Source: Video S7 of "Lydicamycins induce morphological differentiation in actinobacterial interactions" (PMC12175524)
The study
The authors grow pairs of actinobacteria side by side on agar and ask whether metabolites made by one strain affect the development of its neighbour. The strain here, Streptomyces sp. P9-2B2, was isolated from soil in a Danish deer park and makes lydicamycins, a family of antibiotics. The authors also made a mutant with a stop codon in the biosynthetic gene lyd60.

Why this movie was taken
It shows wild-type P9-2B2 in monoculture, as the reference for a companion movie of the mutant alone. One whole dish is filmed in colour, with no fluorescent marker. The handwritten label (P92B2, 14-12-22) appears mirrored. Time-lapse plates were spotted with 10 µL of spore stock and kept at 30°C; the medium is probably potato dextrose agar, but the caption does not say. The methods give one image every 60 min for 7–10 days; the caption says 10 days, but the file has about 170 frames, so the exact interval or duration is uncertain. No clock or scale bar is visible.

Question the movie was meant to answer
How does a wild-type colony growing alone develop over time, and when do visible changes in its appearance begin?

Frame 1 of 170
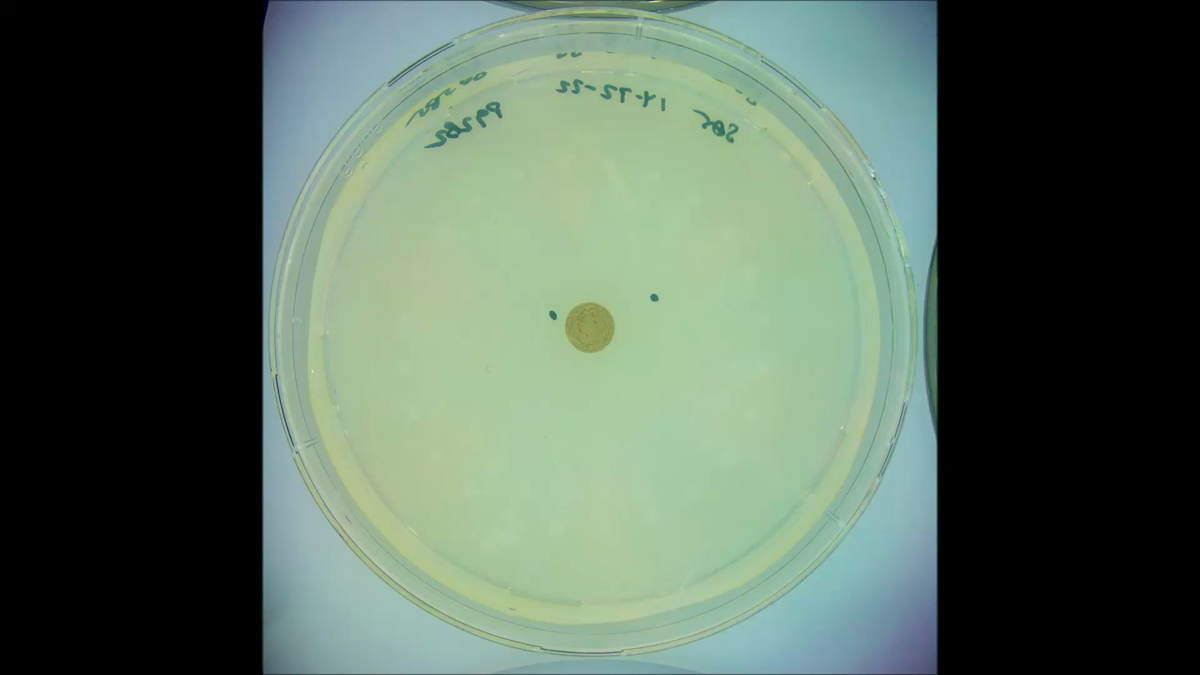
The organism is a filamentous bacterium whose colony works as a differentiated mycelium. In Streptomyces generally, spores germinate into hyphae that extend at their tips and branch through the agar as substrate mycelium, secreting enzymes that release nutrients. As food runs low, the colony commonly switches programme: bld-controlled signalling raises hydrophobic aerial hyphae, whi-controlled septation cuts these into spores, and antibiotic and pigment production often accompanies the switch. Here P9-2B2 can make lydicamycins and has no neighbour, so any timing of development seen is its own baseline, against which the lyd60 mutant can be compared.

A dense, opaque, tan disc occupies the inoculation site, about 7 mm wide assuming a standard 9 cm dish, close to what a 10 µL drop covers. This is probably the dried spore inoculum: the mutant movie and a coculture movie also open on a spot-sized disc, although a much fainter one. A young mycelial mat would look similar, so the frame cannot show whether the spores have germinated. In other streptomycetes germ tubes emerge after about 4 h on agar (PMC1249576) or 10 h in rich liquid medium (PMC6262040). The fine surface wrinkles could come from drying or from crowded hyphae. No white or grey bloom marks aerial hyphae, and the agar carries no obvious pigment.

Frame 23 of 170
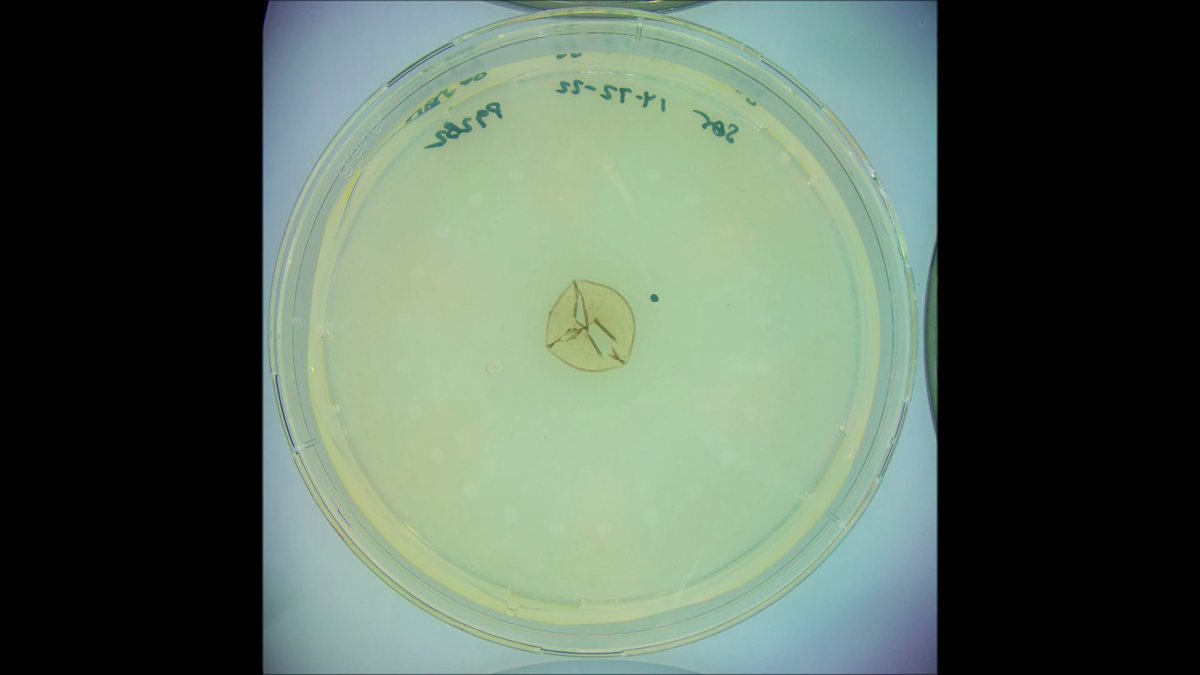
The young colony goes from no visible growth to stretching as a whole sheet, and then tears. Its diameter holds at 7 mm through frame 8, reaches about 10 mm by frame 12 and 12 mm by frame 16, then slows to about 13 mm. Frames 2–4 repeat frame 1, so the still period is shorter than it looks, but it fits a germination lag: the mutant and coculture spots in the companion movies also stay unchanged until about frames 10–12.

The wrinkles move apart as the disc widens. Their pattern enlarges about 1.2-fold by frame 10 and 1.4-fold by frame 12, matching the rim, so the whole mat expands rather than adding only a new margin. Spore swelling, hyphal growth throughout the mat or water uptake could drive this, and it explains a spread too fast for tip growth at the edge. The mat pales as it stretches.

From frame 12 the outer mat stretches more than the centre, which would put the rim under hoop tension. A crack opens in the outer half at frame 12, and by frame 16 three radial cracks nearly meet at the centre. They then gape while the rim darkens and juts out beside them. Drying could contribute. No white bloom is visible.

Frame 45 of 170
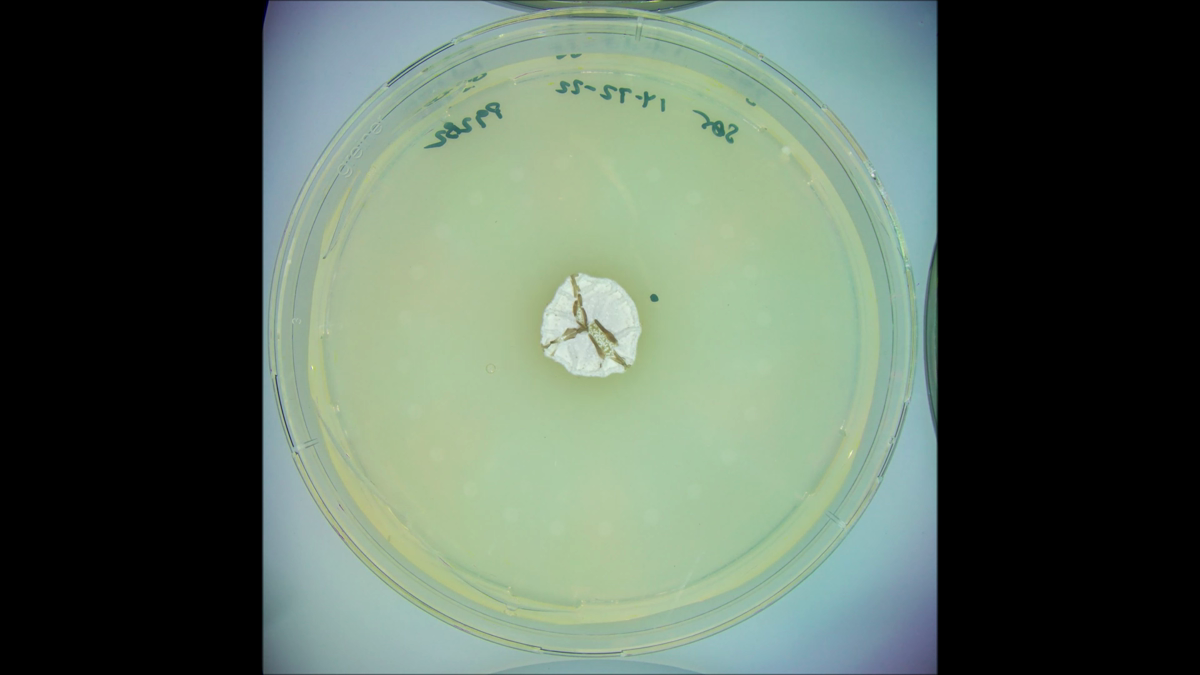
The colony switches from vegetative growth to aerial development: a white, light-scattering bloom, almost certainly aerial hyphae, first shows as an off-centre crescent at frame 25. It spreads through the inner mat, leaves the rim bare, fills most of the interior by frame 30 and reaches the edge by frame 34. Because the mat had stretched as one sheet, most of it is probably of similar age, so the outward wave more likely follows local density or nutrient depletion than age alone. In other streptomycetes, surfactant peptides and chaplins let hyphae break into air. The abrupt whitening supports the earlier view that paling was not aerial growth.

The colony widens only slightly, to roughly 13–14 mm, while its surface folds and its rim becomes scalloped, probably because mat expansion now meets resistance. The torn edges stay brown and largely bare, but pale specks fill the widest gap from about frame 32, probably hyphae regrowing there.

A yellow-brown halo first becomes measurable in the surrounding agar at about the time of the bloom and is clear but still weak by frame 45, suggesting that a diffusible product is released as the colony differentiates; its colour cannot identify lydicamycin. A faint greyish cast by frame 45 does not establish sporulation.

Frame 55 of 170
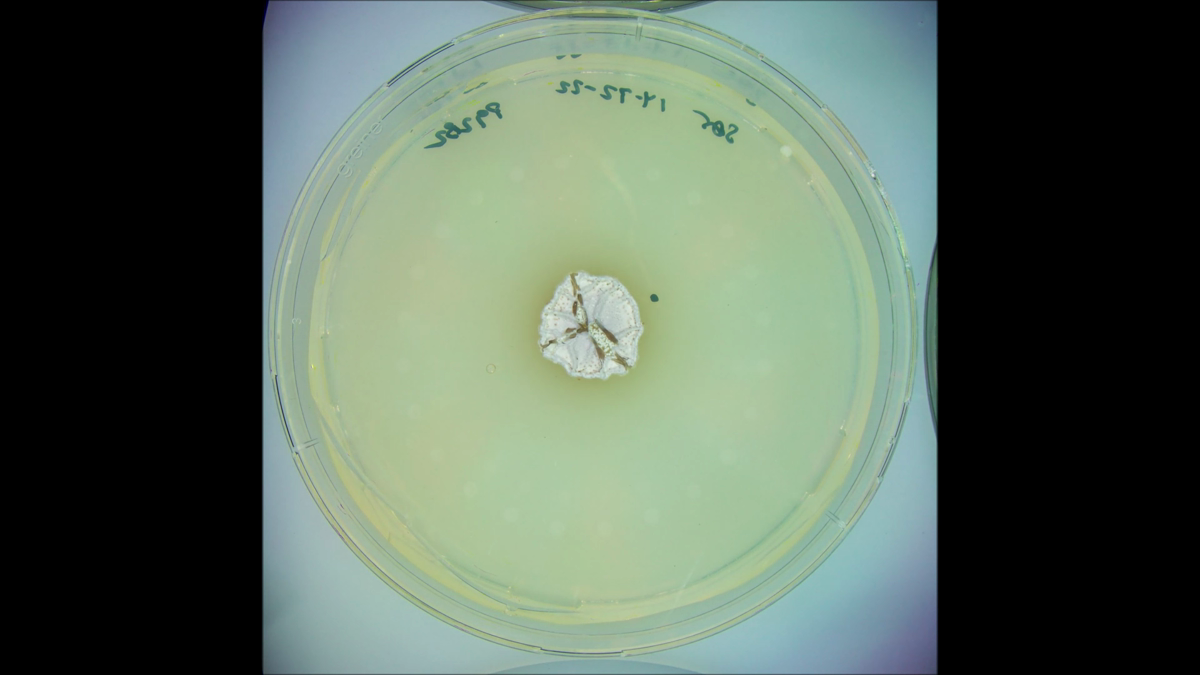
The colony has almost stopped spreading and is now mostly maturing and secreting. It widens only from about 14 to 14.5 mm, with a thin pale fringe outside a more deeply scalloped rim. Small brown specks, only faint at frame 45, become clear on the white mat around frame 47 and multiply by frame 55, mainly toward the margin and in the sectors beside the cracks. They are probably exudate droplets: some streptomycetes are well known for droplets on their aerial mycelium (PMC7689815), which can carry pigment and antibiotics. Local collapse of aerial hyphae, exposing brown mat, could look the same at this resolution.

The surrounding yellow-brown halo darkens and extends steadily, consistent with continued release and diffusion of a product, though its identity remains unknown. The interior's greyish cast deepens slightly while the outer band stays whiter, as expected if the centre is maturing first. Spore chains may be forming there, but the change is too subtle to establish sporulation. The torn edges remain brown, while the pale specks in the widest gap enlarge and begin to merge, so regrowth there continues.

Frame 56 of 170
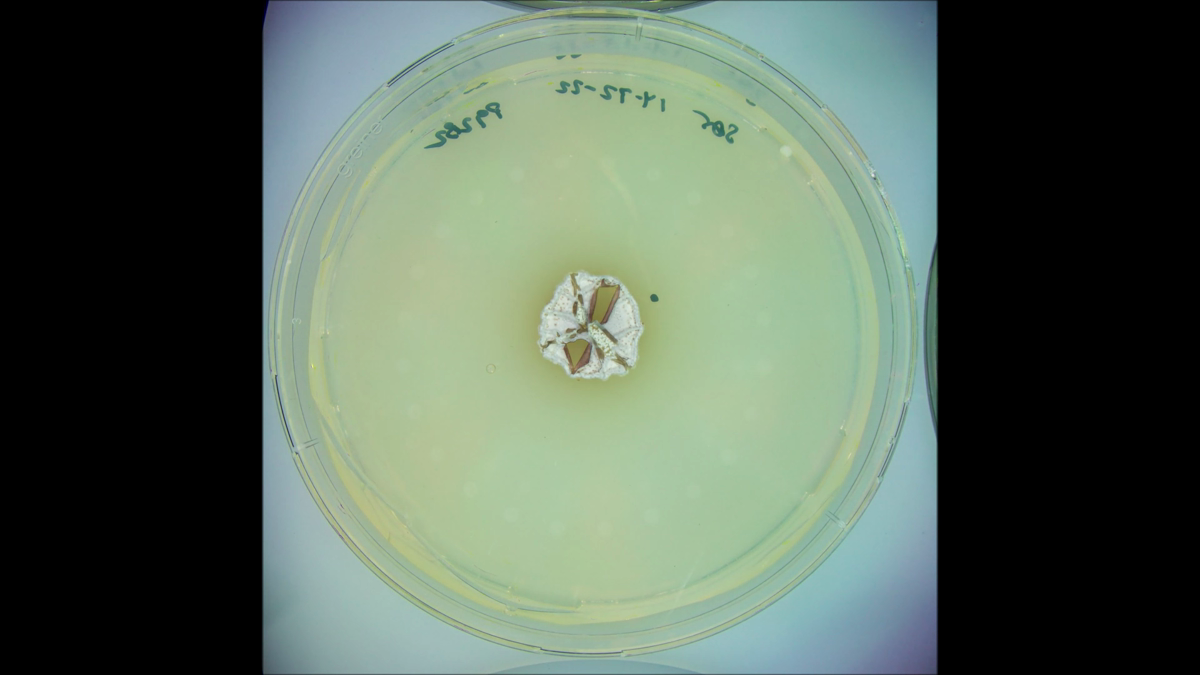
The mature mat ruptures a second time: within a single frame interval, two new holes, each about 5 mm long on the assumed dish scale, gape open in previously whole sectors between the old cracks. The colony outline hardly changes, so this is sudden release of stored strain, not growth or gradual lysis. Stress probably kept building after spreading slowed, as the cohesive hyphal mat buckled over its anchorage and perhaps dried unevenly; outside disturbance cannot be excluded. The outer margin still bridges both holes.

The torn flaps expose broad reddish-brown faces, probably pigmented substrate mycelium on the mat's cut side or underside, with aerial growth confined to the top. Smooth yellow-brown agar shows through the holes, suggesting that the mat had partly lifted or peeled away cleanly. That agar is darker than the outer halo, as expected if the colony is the source of the diffusing product. Bloom and brown specks elsewhere are essentially unchanged.

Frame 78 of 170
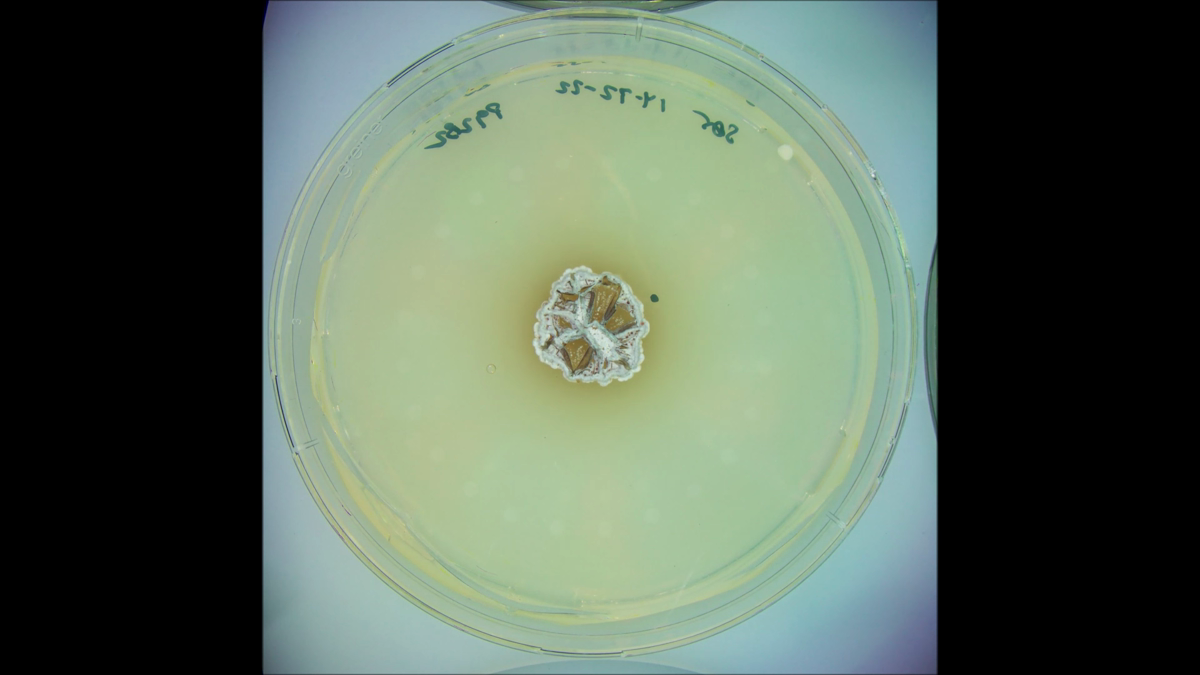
The colony keeps tearing, then begins to recolonise its wounds. A third large hole opens beside the upper one at frame 57 and widens through frame 60, smaller splits appear on the opposite side, and another gap there is open by frame 66, so strain was released over several frames rather than in one snap at frame 56. The large openings then change little. Pale specks appear on the exposed floor of the upper hole around frame 67 and multiply in the large holes by frame 78, probably as surviving substrate hyphae or dislodged spores grow there. The floor also browns, from accumulating pigment or a thin new mycelium. The upper hole's flaps begin to lose their reddish brown and turn greyish from about frame 74, a first hint of growth on the torn faces. The speckled floor of the older gap is now mostly white, supporting earlier regrowth.

A fresh white scalloped band widens the colony from about 14.5 to 16 mm, so slow marginal growth continues. Brown specks multiply and merge between the folds, which suggests exudate or local loss of aerial hyphae, while the halo darkens and spreads. A separate white spot near the dish edge also enlarges, probably a satellite or contaminant colony.

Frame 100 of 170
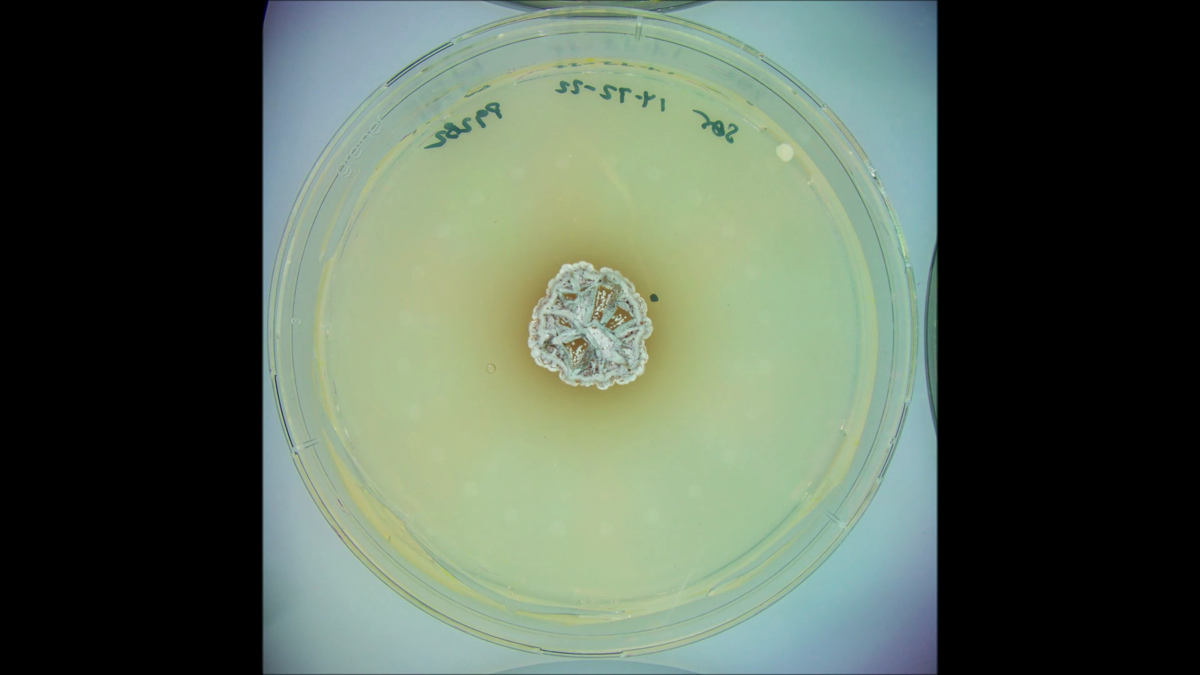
The colony resurfaces its wounds with what is probably new aerial mycelium, and it does so hole by hole. The upper hole's flaps brighten steadily through this interval and are mostly grey-white by about frames 94–100, while those of the lower hole lose their brown tint but stay dark until about frame 94 and are only beginning to brighten by frame 100. Hyphae once buried in the mat therefore probably remained alive and, once exposed to air, raised aerial hyphae, so the confinement of bloom to the top surface was only temporary. Sporulation could add to the grey, but this view cannot show spore chains.

On the floors of the large holes, white specks enlarge, brighten and partly merge, especially after frame 89, while brown ground persists between them. This patchiness supports regrowth from scattered hyphal remnants or spores rather than a continuous front from the torn edges. The holes themselves barely change shape, so major tearing has paused.

The scalloped margin advances slowly, from about 16 to 17 mm, and small brown specks, possibly exudate, dot its outer band. The halo keeps darkening and spreading, consistent with continued secretion.

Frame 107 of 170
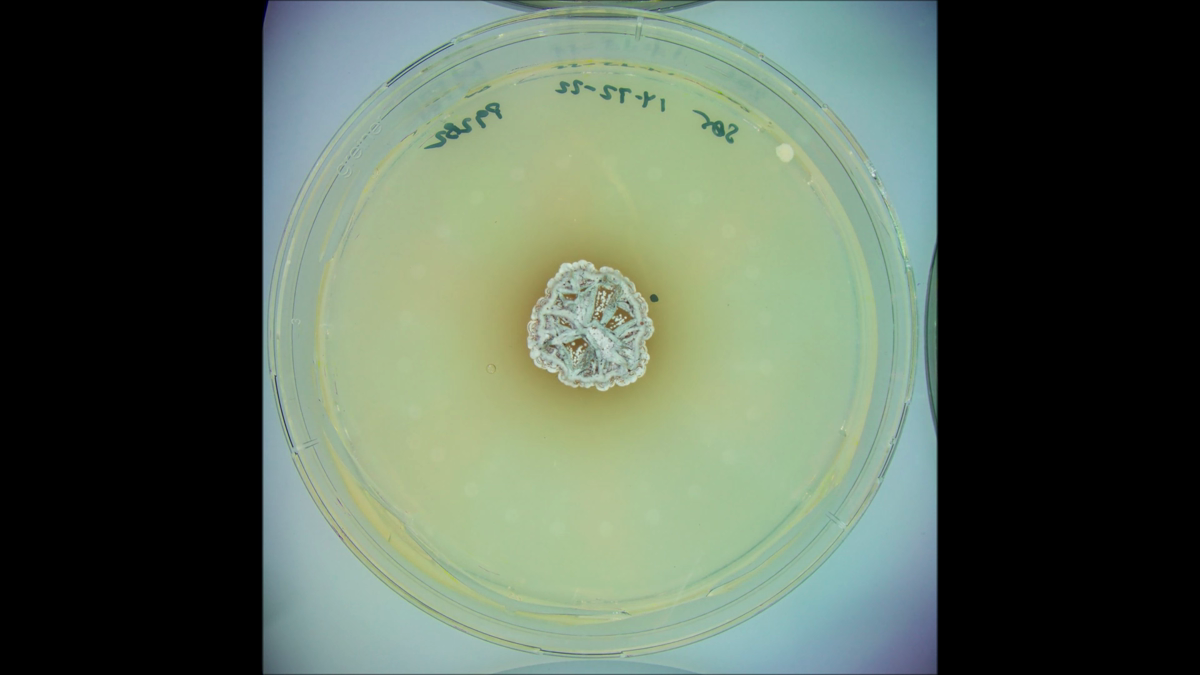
The colony is in a slow, steady phase: its margin keeps growing while its wounds go on filling, with no new rupture. The scalloped rim advances by only about half a millimetre, to roughly 17.5 mm, and the pale outermost lobes remain whiter than the grey interior. This fits young aerial mycelium following hyphal growth at the edge, where fresh nutrients are probably still reachable.

The torn flaps keep brightening, and those of the lower hole, which lagged behind, now pale clearly, supporting lasting aerial growth on the exposed mycelium; spore formation could contribute, but cannot be resolved here. On the floors of the large holes the white patches also enlarge: their share of the central floor rises from roughly a third to nearly a half in the two upper holes and from about a half to 70% in the lower one. Brown ground still remains between them. Recolonisation is therefore still active, seeded from many points. The halo continues to deepen at about its earlier rate, consistent with ongoing release rather than a fresh burst, although diffusion of earlier product contributes to its extension.

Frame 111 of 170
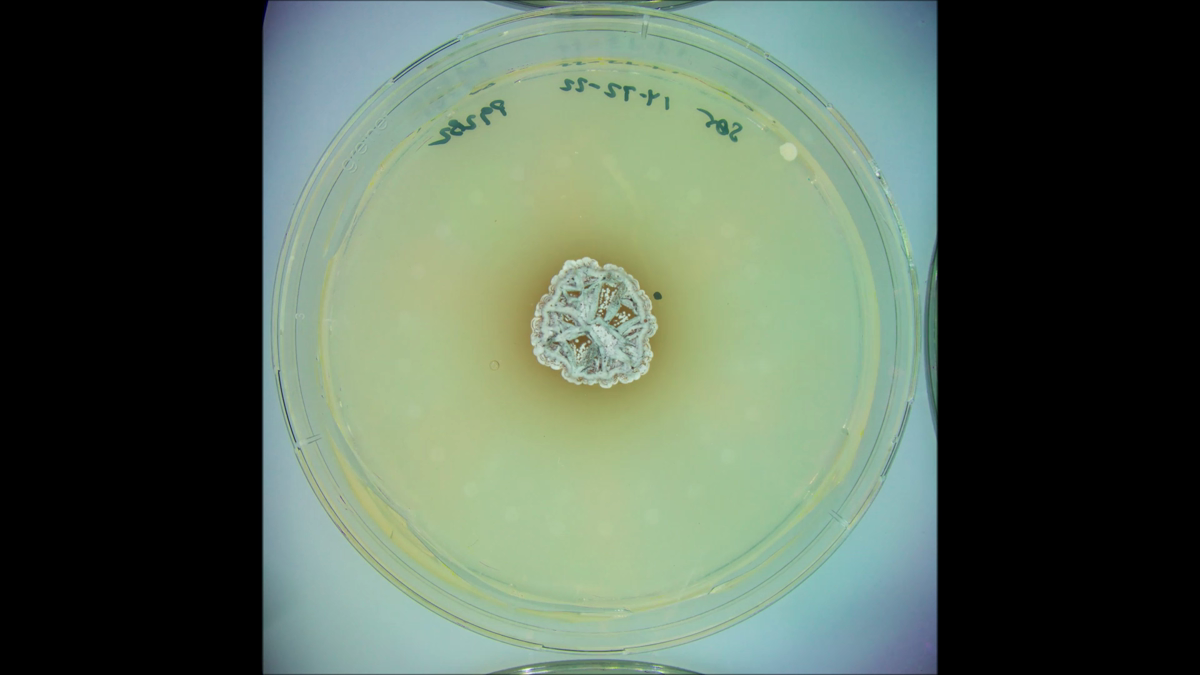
The colony's biology cannot be followed over these four frames, because frames 108–110 repeat frame 107 and only frame 111 is a new image. In that image the dish has been displaced slightly, carrying colony and label with it, so this is handling and not mycelial movement; the mutant's dish is displaced at nearly the same point in its own movie, as if the filming was interrupted.

Across the break the colony has grown only about as much as in one or two ordinary frames, remaining about 17.5 mm wide, so little developmental time seems to be missing. It keeps the same pale scalloped margin, grey-white flaps and patchy white regrowth on the brown floors of the holes. The mat survives the displacement without a new split or any clear widening of the old holes. Its earlier ruptures have probably relieved much of the stored strain, and the regrown mycelium may also help hold the flaps in place, though the disturbance may simply have been too gentle to test this. At frame 56, by contrast, the mat tore without any shift of the dish. Whether the colony is still releasing product cannot be judged from a single new image.

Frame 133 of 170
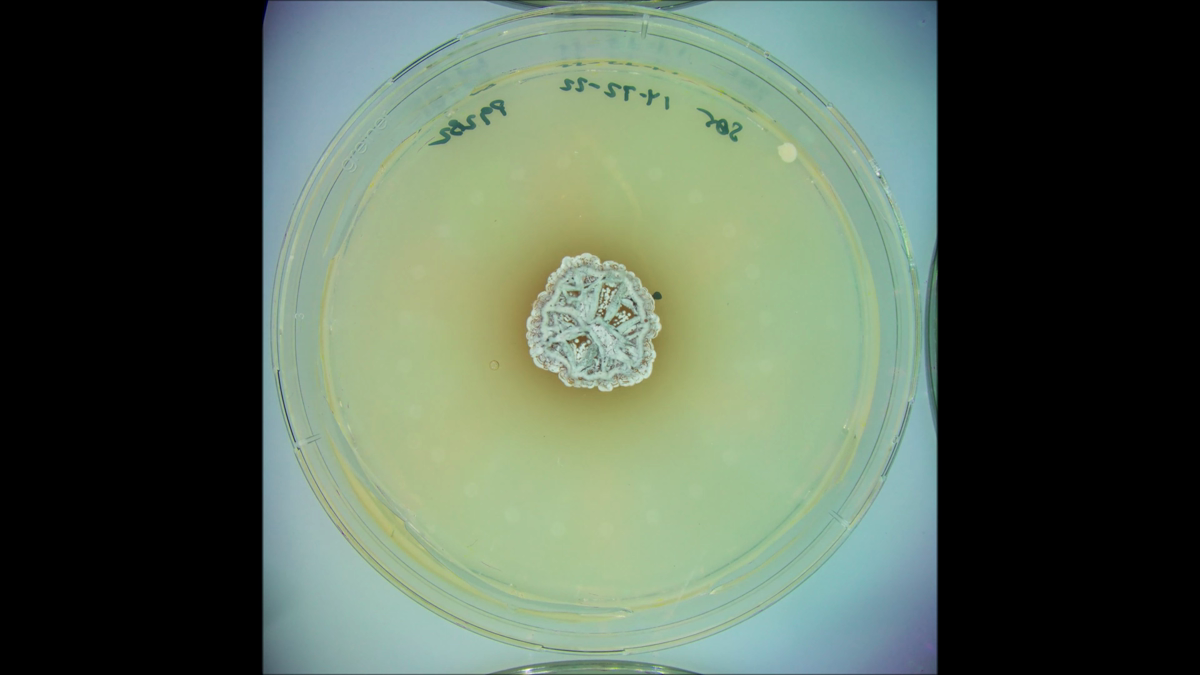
The colony now widens only at its margin, while its wounds finish most of their regrowth. The rim advances on all sides without a burst, from about 17.5 to 18.5 mm, or roughly 0.025 mm of radius per frame, a plausible pace for hyphal tip extension if images are about hourly. The interior pattern stays fixed, so this is a different mode from the initial spread, which was more than ten times faster and stretched the whole mat.

The outer band broadens outside the older white ridge: fresh white lobes lead, and brown-grey specks accumulate behind them. New margin therefore seems to repeat the mat's earlier sequence, aerial growth first, then probably exudate or local loss of aerial hyphae.

The holes keep their shape, but their surfaces still change. The lower hole's flaps brighten until they nearly match the others, and white patches expand over the floors, from nearly a half to about 60% of the centre of the upper hole and from about 70% to 90% in the lower one. Regrowth is slower than before frame 107, as expected as free space or local nutrients run out. The halo deepens and extends steadily, consistent with continued release, though diffusion of earlier product could explain the extension.

